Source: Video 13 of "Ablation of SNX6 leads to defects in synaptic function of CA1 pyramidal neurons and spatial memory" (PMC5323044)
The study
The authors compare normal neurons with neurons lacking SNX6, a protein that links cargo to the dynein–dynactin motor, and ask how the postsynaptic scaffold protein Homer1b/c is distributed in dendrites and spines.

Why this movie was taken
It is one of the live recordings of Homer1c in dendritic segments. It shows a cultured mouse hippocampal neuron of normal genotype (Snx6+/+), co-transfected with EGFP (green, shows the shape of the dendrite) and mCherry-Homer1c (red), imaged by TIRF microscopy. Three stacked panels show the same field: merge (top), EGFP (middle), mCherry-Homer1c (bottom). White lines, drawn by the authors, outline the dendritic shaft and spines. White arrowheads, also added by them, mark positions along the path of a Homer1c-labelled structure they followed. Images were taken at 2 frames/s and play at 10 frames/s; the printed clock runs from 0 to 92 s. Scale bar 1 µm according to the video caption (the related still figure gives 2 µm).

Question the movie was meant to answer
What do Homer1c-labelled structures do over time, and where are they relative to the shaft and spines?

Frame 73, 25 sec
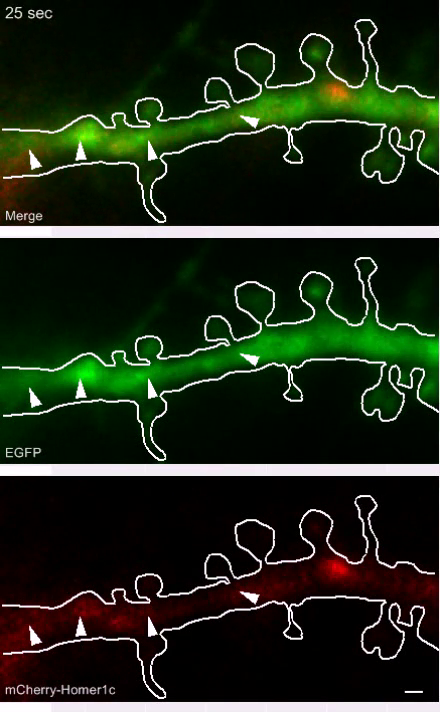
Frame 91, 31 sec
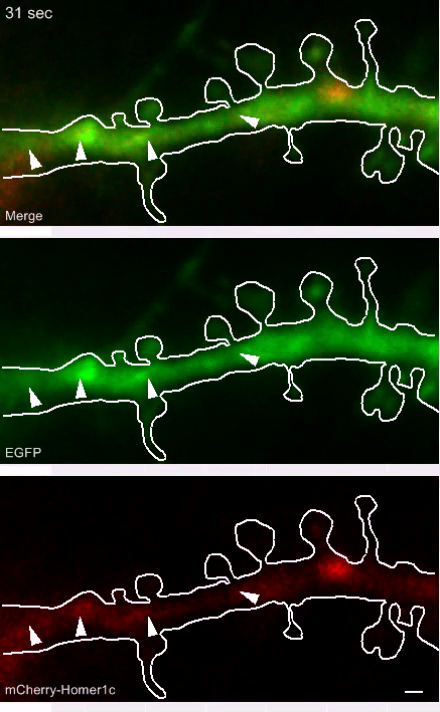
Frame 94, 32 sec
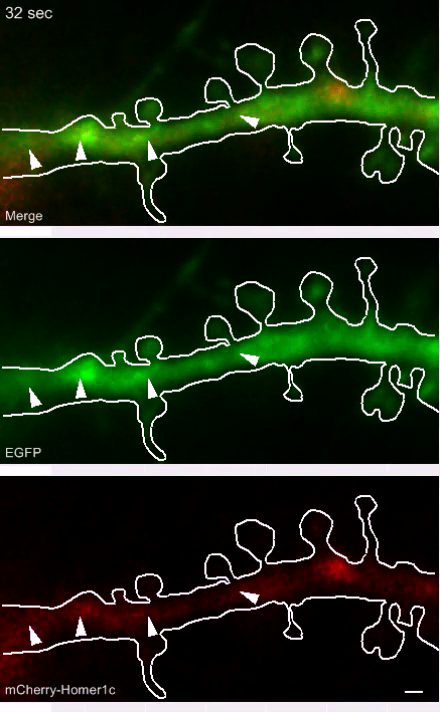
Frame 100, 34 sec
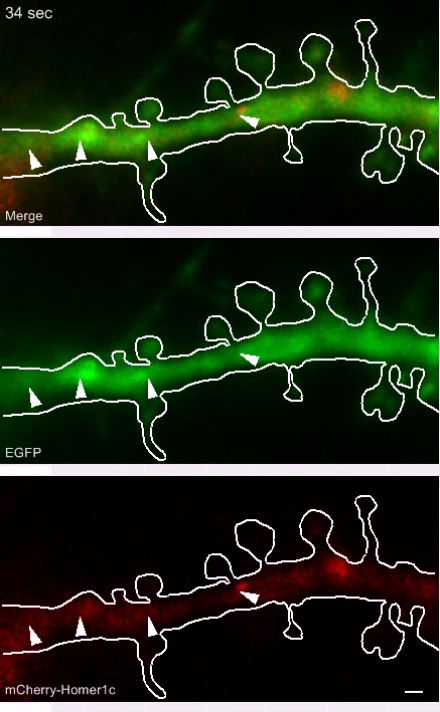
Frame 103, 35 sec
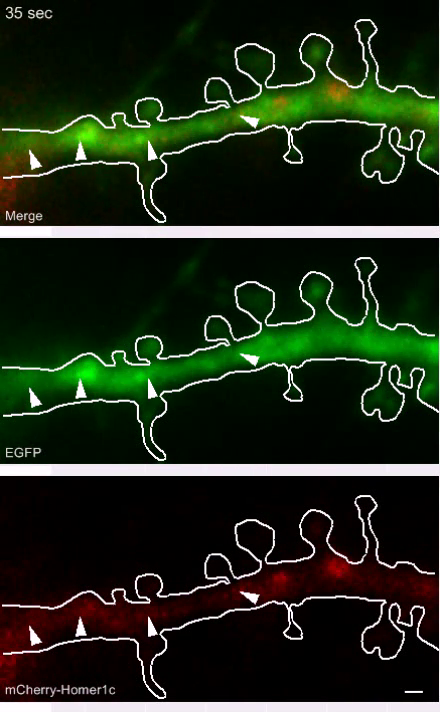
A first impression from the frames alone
Mobile Homer1c appears to stop at a stationary pool for about 7 s, then leaves in the opposite direction without a lasting gain in the pool. Seen: a travelling spot merges with the cluster by clock 25 s. The cluster is brighter and wider through about 31 s with flat EGFP, then returns to baseline as a patch separates and moves back at 33-35 s. Established: Homer1c tetramerizes and binds Shank and mGluRs, so a mobile and an anchored assembly could in principle bind or exchange. Inference: this may be a reversible inspection, or kiss-and-run, of a scaffold pool by a carrier, and such an encounter could also exchange material in equal amounts without changing brightness. The background predicts transport, but not a stop at a pool followed by reversal. The alternative is that the cargo passed above or below the pool while a different one left. It is a single event.

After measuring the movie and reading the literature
Moving Homer1c spot pauses at cluster, then reverses
In one recorded event, a travelling spot of the synaptic scaffold protein Homer1c reached a fixed Homer1c cluster at the base of a spine, a spot stayed there for about seven clock-seconds, and a spot then ran back the same way, with no detectable lasting change in the cluster's brightness.

First, what cannot be decided: the movie has no label for identity, exchange, actin, microtubules or depth, and the event is single (1 of 1 spots seen reaching this cluster). What is seen is the movement; its cause is untested.

Homer1c is a postsynaptic scaffold protein; most labelled structures sit still and a minority travel. Here a travelling spot enters from the left, reaches a fixed cluster at a spine base near clock 25 s, and a spot runs back left from about 32 s (kymograph). The cluster's signal goes from 44.1 to 63.2 and back to 42.3; no other seven-image mean exceeds 46.9. EGFP and shaft red stay flat. Nothing appears in the shaft on the far side. The observation stands.

Some measurements limit it. The extra signal at the cluster, 21.3 +/- 1.2, is about 1.5 times that of the spot before (13.7 +/- 1.6) or after (14.4 +/- 1.5), so it is roughly a cargo's worth but not an exact balance; the free spot varies from 6 to 25 and the display is not linear. The widening is weak. The offset of the extra signal from the cluster is only about 2 SE. The net step is indistinguishable from zero, but up to about 10% could be missed. The spot is faint at idx 21-23, where positions were hand-placed. The patch at x~240 near 33 s is separate from the departing one. The clock and caption disagree twofold about time.

The interpretation is weaker. Of three clear pauses on this track, two are away from the bright cluster, and one lasts three times as long. Stopping therefore needs no scaffold recognition. Those pauses lie near spines by eye, untested against chance. Kiss-and-run with equal exchange is neither shown nor excluded. Five other movies gave no clear second case (0 of 5), but only four were kymographed, one path each; Video 14 shows a departure without an arrival, and in Video 16 a structure arrives and stays.

The source plots the path in Figure 8A, with an arrowhead at the cluster at 22 s, about 3 s before my track reaches it. The passages I found conclude only that the structure stayed in the shaft; bidirectional movement and pauses are shown elsewhere. The nearest paper opened, PMC6669925, reports dendritic lysosomes stopping, reversing or anchoring at actin patches, 65% of which carry homer1. What is new is one measured visit of a Homer1c spot to a Homer1c pool: a new case of a known kind. Photoconversion and actin labelling over many encounters, against pool-free spine bases, would settle it.

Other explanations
1. Specific, reversible binding to the scaffold pool (inspection / kiss-and-run), with or without balanced exchange: about 12%. For: 1 of 1 arrivals at the pool stopped there and reversed. Against: 2 of 3 pauses on the track are elsewhere, one of them three times longer; the reversal occurred only at the pool, but n = 1.
2. Arriving and leaving spots are different structures: about 13%. For: no identity label; excess at the pool exceeds the arriving signal; another leftward spot appears at idx 46-48 near x~280, not from the pool. Against: one rise, one fall, nothing on the far side.
3. Overlap in projection without contact: compatible with the best explanation and untestable here. TIRF gives no usable depth, and the offset is only about 2 SE. A carrier passing through to the right is disfavoured by the far-side test, unless it left the TIRF field.
4. Artefact (focus, lamp, scaling, spliced frames): below 5%. EGFP and shaft red are flat, the excess is local, no saturation, images distinct.
5. Lasting delivery or removal: not detected; up to about 10% of the pool not excluded.

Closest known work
Nearest: PMC6669925 (van Bommel 2019, passages opened): dendritic lysosomes frequently stop, reverse or anchor at F-actin-rich structures in the shaft or at spine bases; 65% of actin patches co-localise with homer1; latrunculin increases the mobile fraction. Same: a moving structure stops and reverses near a spine base. Differs: lysosomes and KIF17-coupled peroxisomes; actin was imaged there and not here.
PMC5323044 (source, passages and figures opened): bidirectional, pausing Homer1c puncta and the Figure 8A path. Differs: the encounter is not analysed.
PMC6737913 (passages opened): synaptopodin clusters move less than 2 um; a contrast.
PMC12772503 and PMC13202839 (search openings only): circulating dense-core vesicles; leads, not tests.
Gerrow 2006 and Goo 2017: seen only as citations.
Left as new: only the measurement that one Homer1c spot visited a Homer1c pool and left no detectable change, n = 1.

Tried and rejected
Focus or lamp flicker: EGFP and shaft red flat. Duplicated or spliced frames: regular tripling only. Passing through to the right: no far-side spot. Spot at x~240 as the departing patch: separate. Net delivery: not detected. Exact one-cargo balance: not supported, the excess is about 1.5 times the neighbouring spot signal. Docking offset: only about 2 SE. Scale-bar conflict: by eye the bar is about 4% of field width in the movie (1 um) and about 9% in the figure (2 um), so they roughly agree. Speed: fast runs 1.5-1.8 um per image; 0.5 s per image would give 3.0-3.6 um/s, so the printed clock is likelier, but this is inference. Video 16 intensity in a check was read at the wrong site and is not used. Not run: chance test for pauses near spines; quantified static signal at the other pause sites; knockout movie.

